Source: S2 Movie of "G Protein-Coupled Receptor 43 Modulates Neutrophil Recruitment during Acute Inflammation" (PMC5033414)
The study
The authors inject mice intraperitoneally with bacterial lipopolysaccharide (LPS, 0.5 mg/kg) and image vessels of the small intestine in living, anaesthetised animals. They test what GPR43, a receptor for short chain fatty acids that is highly expressed by neutrophils, does in neutrophil recruitment.

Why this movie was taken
It shows a Gpr43−/− mouse at 4 h after LPS and is the counterpart of a wildtype movie (S1). Single panel, intravital spinning-disk confocal microscopy of the externalised jejunum, 20x objective; post-capillary venules were imaged. Antibodies were given intravenously: PE anti-Ly6G labels neutrophils (red), FITC anti-CD31 labels endothelium (green). The paper does not explain the diffuse red within the vessels. Recorded at 25 frames per minute and exported at 7 frames per second; about 100 distinct frames, so about 4 min of real time. No clock or scale bar is visible.

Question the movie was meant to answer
How do neutrophils inside the intestinal vessels behave in a mouse lacking GPR43 at 4 h after LPS?

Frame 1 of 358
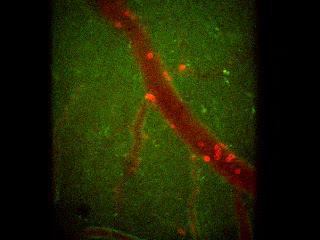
A post-capillary venule of the jejunum runs through the field, joined by narrower side vessels. Ly6G-labelled neutrophils are present in this venule and along its wall. In such venules, LPS is known to make the endothelium display selectins and integrin ligands such as ICAM-1. Selectins slow passing neutrophils into rolling, then chemokine signals activate their β2 integrins so that they arrest, crawl and may leave the vessel. Neutrophils also carry GPR43, which senses short chain fatty acids made largely by gut bacteria and guides mouse neutrophils toward them in vitro [PMC3115979]. This mouse lacks it, so the movie tests how its neutrophils interact with the wall 4 h after LPS.

Recruitment already appears to be under way: about fifteen neutrophils lie in or along the venule, several grouped in its wider part and a bright pair or elongated cell at a side-branch mouth. Many sit at the vessel edge, as expected for wall contact, but one frame cannot separate rolling from firm adhesion or show flow direction. One neutrophil beside the venule may have emigrated or may occupy a small, poorly visible vessel; CD31 outlines the endothelium too faintly to decide. The diffuse signal filling the lumen is probably unbound anti-Ly6G in plasma, and usefully marks the perfused space.

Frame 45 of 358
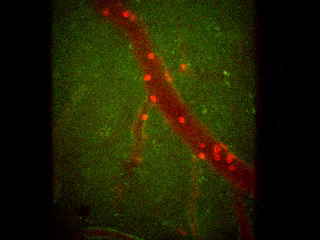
Some neutrophils are rolling while others hold firm, so selectin-type tethering and firmer adhesion coexist here without GPR43. The bright object at the side-branch mouth proves to be two neutrophils: one stays near the junction while the other separates and moves about three cell diameters along the wall. A small labelled object, perhaps a partly out-of-focus cell, rolls some five diameters along the same wall to the junction cell and is lost there. Another neutrophil travels up the side branch toward the venule. These and several slower movers, including two in the wider part, all head toward the venule's narrower end. That shared direction suggests this is downstream, with the side branch feeding in, and roughly 30 s is too short for crawling to explain the larger displacements.

One neutrophil appears over mid-venule, edges forward, then nearly stops. It was probably captured from flow onto the wall above or below the focal plane, with β2 integrins beginning to hold it. Most of the cluster, an elongated cell on the far wall and the neutrophil beside the venule stay put, and no cell visibly crosses the wall.

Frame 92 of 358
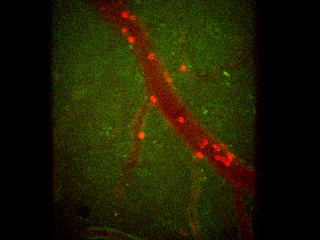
Neutrophils lacking GPR43 keep rolling in from upstream, so adhesion to this wall is being resupplied. The side-branch neutrophil reaches the junction, passes the cell held there without dislodging it, then follows the same wall downstream. It covers roughly a dozen cell diameters in about 30 s, faster once in the venule, perhaps because shear or bond density differs there. It almost catches the neutrophil that left the junction earlier, which itself rolls about nine diameters and then stalls near the downstream end. This pace is too fast for crawling and probably far slower than the blood, as expected when selectin bonds break and reform. A third neutrophil, faint and nearly still low in the branch at first, then brightens and rolls about four diameters along it before slowing, confirming that the branch feeds the venule.

In the wider part, another neutrophil enters from upstream and slows as it joins the cluster. One cluster cell lets go and moves about two diameters within seconds, coming to rest against a neighbour; the others creep only slightly. The junction, mid-venule and far-wall cells barely move, consistent with integrin-mediated arrest. Neighbours sharing one flow yet behaving differently suggests local differences in adhesion. No cell visibly crosses the wall.

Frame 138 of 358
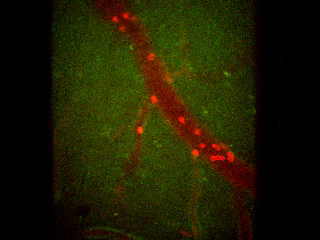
Adhesion now tends toward slow, intermittent rolling: no fast roller crosses the venule, and most moving neutrophils advance only about one to two cell diameters in roughly 30 s. The side-branch neutrophil, already slowed, moves less than one diameter. One neutrophil peels away from its neighbour in the cluster and edges steadily downstream, while three others shift the same way and line up. Near the downstream end, a wall-hugging neutrophil closes on the one that has stalled, touches it, apparently slips past and rolls on, covering about four diameters in all, while the stalled cell stays. Stronger E-selectin contacts, or partly activated β2 integrins, which are known to support slow rolling before full activation gives arrest [PMC8417109], probably slow these cells without locking them. Their rounded shapes favour slow rolling, but crawling remains possible.

The junction and mid-venule cells hold firm, so GPR43 is not strictly required for sustained adhesion. The neutrophil beside the venule, still for about 85 s, now lets go, stretches out and slides toward the venule, fading as it moves along a faint connecting channel. It therefore most probably sat in a small vessel draining into the venule, rather than in the tissue.

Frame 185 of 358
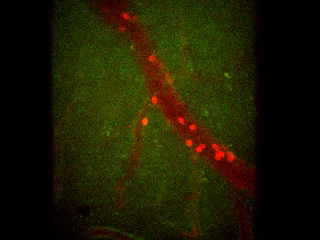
Adhesion stays reversible in several of these neutrophils, which hold for a while and then move on. The side-branch neutrophil barely advances for about 20 s, then steps roughly one and a half cell diameters and stops again. At about the same time, the neutrophil at the mouth of the lower side vessel lets go and moves one to two diameters, while a neighbour inside the venule edges forward. These near-simultaneous releases could reflect a brief rise in shear breaking weak bonds, or simply chance. The junction and mid-venule cells do not move, so their integrin bonds are probably stronger.

A new neutrophil rolls in from upstream, covers about five diameters in roughly 15 s and slows among the clustered cells. The foremost of the three that had lined up creeps on until it touches a stationary neighbour. Contacts or slower local flow may favour this clustering. At the other end, the neutrophil that passed the stalled cell rolls out of view. The faint neutrophil that left its place beside the venule reaches the venule margin within a few seconds and is lost there, leaving only the small channel; it moved inward, the opposite of emigration. Supply and release thus continue together, without visible emigration; attributing either to GPR43 loss needs the wildtype comparison.

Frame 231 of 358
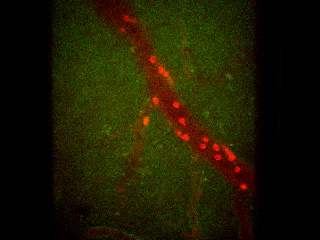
The venule now gains neutrophils from upstream faster than it loses them from view, while its cluster loosens: at least three enter the wider end in the last 20 s or so, and several clustered cells roll on. Fresh tethering and bond release therefore occur together. Contact does not lock these cells in place. The neutrophil next to the mid-venule cell slips past it, then slows about two diameters beyond. One that appears to leave the cluster follows and overtakes it, covering some five diameters in about 5 s, and probably accounts for one of the two cells now along the far wall downstream. The other appears there abruptly between consecutive images, so it was probably captured straight from flow. Near the lower side vessel, two cells touch and separate again.

The junction, mid-venule and side-branch cells hold, shifting only with the tissue, as do a few cluster members. Since neighbours roll past them, stalled flow is unlikely to explain their arrest; activated β2 integrins probably do. Lead cells slowing while others overtake suggests bonds made and broken cell by cell. No emigration is visible.

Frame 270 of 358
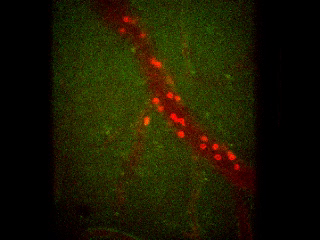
Three neutrophils roll at different speeds through a stable set of adherent cells, so this wall supports both behaviours at once without GPR43. The fastest, the last arrival from upstream, covers about 15 cell diameters in roughly 26 s along the lower wall. It passes the clustered cells, overlaps the two mid-venule neutrophils and slips just past the held one without displacing it. A second covers about ten diameters along the opposite wall and comes up beside a slow-moving cell. A third covers four to five, halting just behind the junction neutrophil. Selectin bonds probably break and reform at different rates in each.

Further downstream, one of the paired cells releases late and moves about five diameters, while its neighbour creeps up into its place. That looks like local exchange.

The junction, side-branch and most cluster cells hold. No further cell enters from upstream, and the number in view stays about the same, so the earlier net gain pauses: cells redistribute downstream. No emigration is visible.

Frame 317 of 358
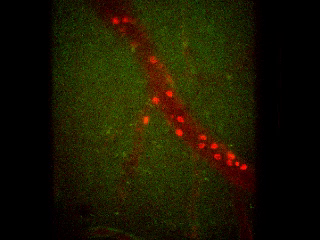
The neutrophils held at the venule wall are now sorted from the rolling ones: a wave of rollers clears past them downstream while most of the adherent set stays put. Within about 10 s, the roller beside its slow neighbour on the far wall passes it and reaches the pair further downstream. That pair then breaks up, and by about 200 s only its held member remains. The roller that had paused behind the junction cell and the one beside the mid-venule cell also move past the junction. They briefly roll side by side, then separate. The leader covers roughly 2–3 cell diameters every 5 s, whereas the other slows and becomes hard to follow. Separation in shared flow again suggests selectin bonds turning over at different rates.

Upstream, one neutrophil creeps against a held neighbour, and a new arrival slows behind it and nearly stops, with a small labelled object between them that may be a partly out-of-focus cell. The cluster thus gains cells while mid-venule thins. The junction, side-branch, mid-venule and most cluster cells have now held for many seconds, supporting integrin-mediated arrest without GPR43. No emigration is visible.

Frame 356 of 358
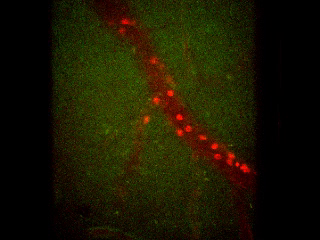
Neutrophils lacking GPR43 still exchange at both ends of an otherwise stable adherent set. Upstream, the last arrival has now held its place for over 30 s, so it has apparently gone from rolling to arrest, probably as β2 integrins engaged ICAM-1. A further neutrophil enters midway at the venule's upstream edge, settles against it within seconds and stays. Another rolls up the lower feeding vessel earlier on but fades before reaching the venule, so it is probably a different cell.

After holding through most of the interval, one cluster cell lets go. It rolls about three diameters in roughly 7 s, slowing as it comes beside the held wall cell at mid-venule. Its neighbours, in much the same flow, do not move, which points to local bond failure rather than a general surge in shear.

Downstream, the leading roller leaves view within about 10 s. The trailing one catches up with the cell that has long been stalled there and merges with it in the image; later a faint cell appears about two diameters beyond, so one of the two may have moved on. Rolling, arrest and release all persist without GPR43, with no visible emigration; whether their balance has changed cannot be told from this movie alone.

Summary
LPS makes venular endothelium display selectins and integrin ligands. Passing neutrophils roll on selectins and arrest as β2 integrins engage. In this GPR43-deficient mouse, rolling, arrest and release coexisted throughout about 4 min. In the first 60 s, neutrophils rolled from the side branch and wider upstream end toward the narrower end, passing held neighbours. Around 60–125 s, movement became slow and intermittent: a side-branch neutrophil crept, stepped once and then held a few diameters short of the junction to the end. From about 125 to 155 s, at least three neutrophils arrived from upstream and the cluster loosened. Between roughly 155 and 215 s, rollers spread downstream at different speeds, one covering about 15 cell diameters in 26 s, and most left. In the last 25 s, a recent arrival stayed arrested, another settled against it, and a cluster cell let go. The junction neutrophil held from beginning to end and the mid-venule one for over 3 min. The number in the venule stayed near 15, rising briefly to about 17–18 around 145–190 s, and the cells became less clustered.

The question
Neutrophils lacking GPR43 still roll, adhere firmly, release and are replaced at 4 h. Held cells appear beside the junction and at mid-venule in frames 92, 185, 270 and 356, while neighbours move past them (frames 231–317). GPR43 is therefore not strictly required for rolling or sustained arrest. No neutrophil visibly crossed the wall, though 4 min in one plane could miss this.

The movie answers partly. In the wildtype counterpart, a wider venule carries about 24 neutrophils at a time, a similar number per visible vessel area, but only about a third keep their place for 24 s, against roughly 55–65% here. That hints at less rolling and more holding without GPR43, but it is one unmatched vessel per genotype. A firm answer needs vessels matched for diameter and shear, with counts from several mice.

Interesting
1. A side-branch neutrophil rolled about four diameters in 15 s, slowed to less than one diameter over the next 50 s, stepped about one and a half, then held for nearly 2 min, while another had rolled through the same branch. Chemokine exposure during slow rolling may have activated its integrins; intermediate-affinity β2 integrins support slow rolling and high-affinity ones arrest [PMC8417109]. The slowing is clear; the cause is a guess. Blocking LFA-1, Mac-1 or CXCR2 during imaging would test it.

2. Arrivals repeatedly slowed beside held neutrophils, yet some slipped past. Arrested cells might capture others through L-selectin and PSGL-1, or mark adhesive patches or disturbed flow. I am moderately sure of the pattern, but chance is possible. Mapping stops against random positions, measuring local flow and blocking L-selectin would separate these.

3. The neutrophil beside the venule sat still for about 85 s, then within some 10 s stretched and slid along a faint channel to the venule margin, where it was lost. It was probably lodged in a small feeding vessel and released into the venule, rather than emigrated. I am fairly confident of the inward movement; its fading means entry into the lumen is inferred. Z-stacks with a plasma dextran and brighter CD31 would confirm that it lay inside a vessel.

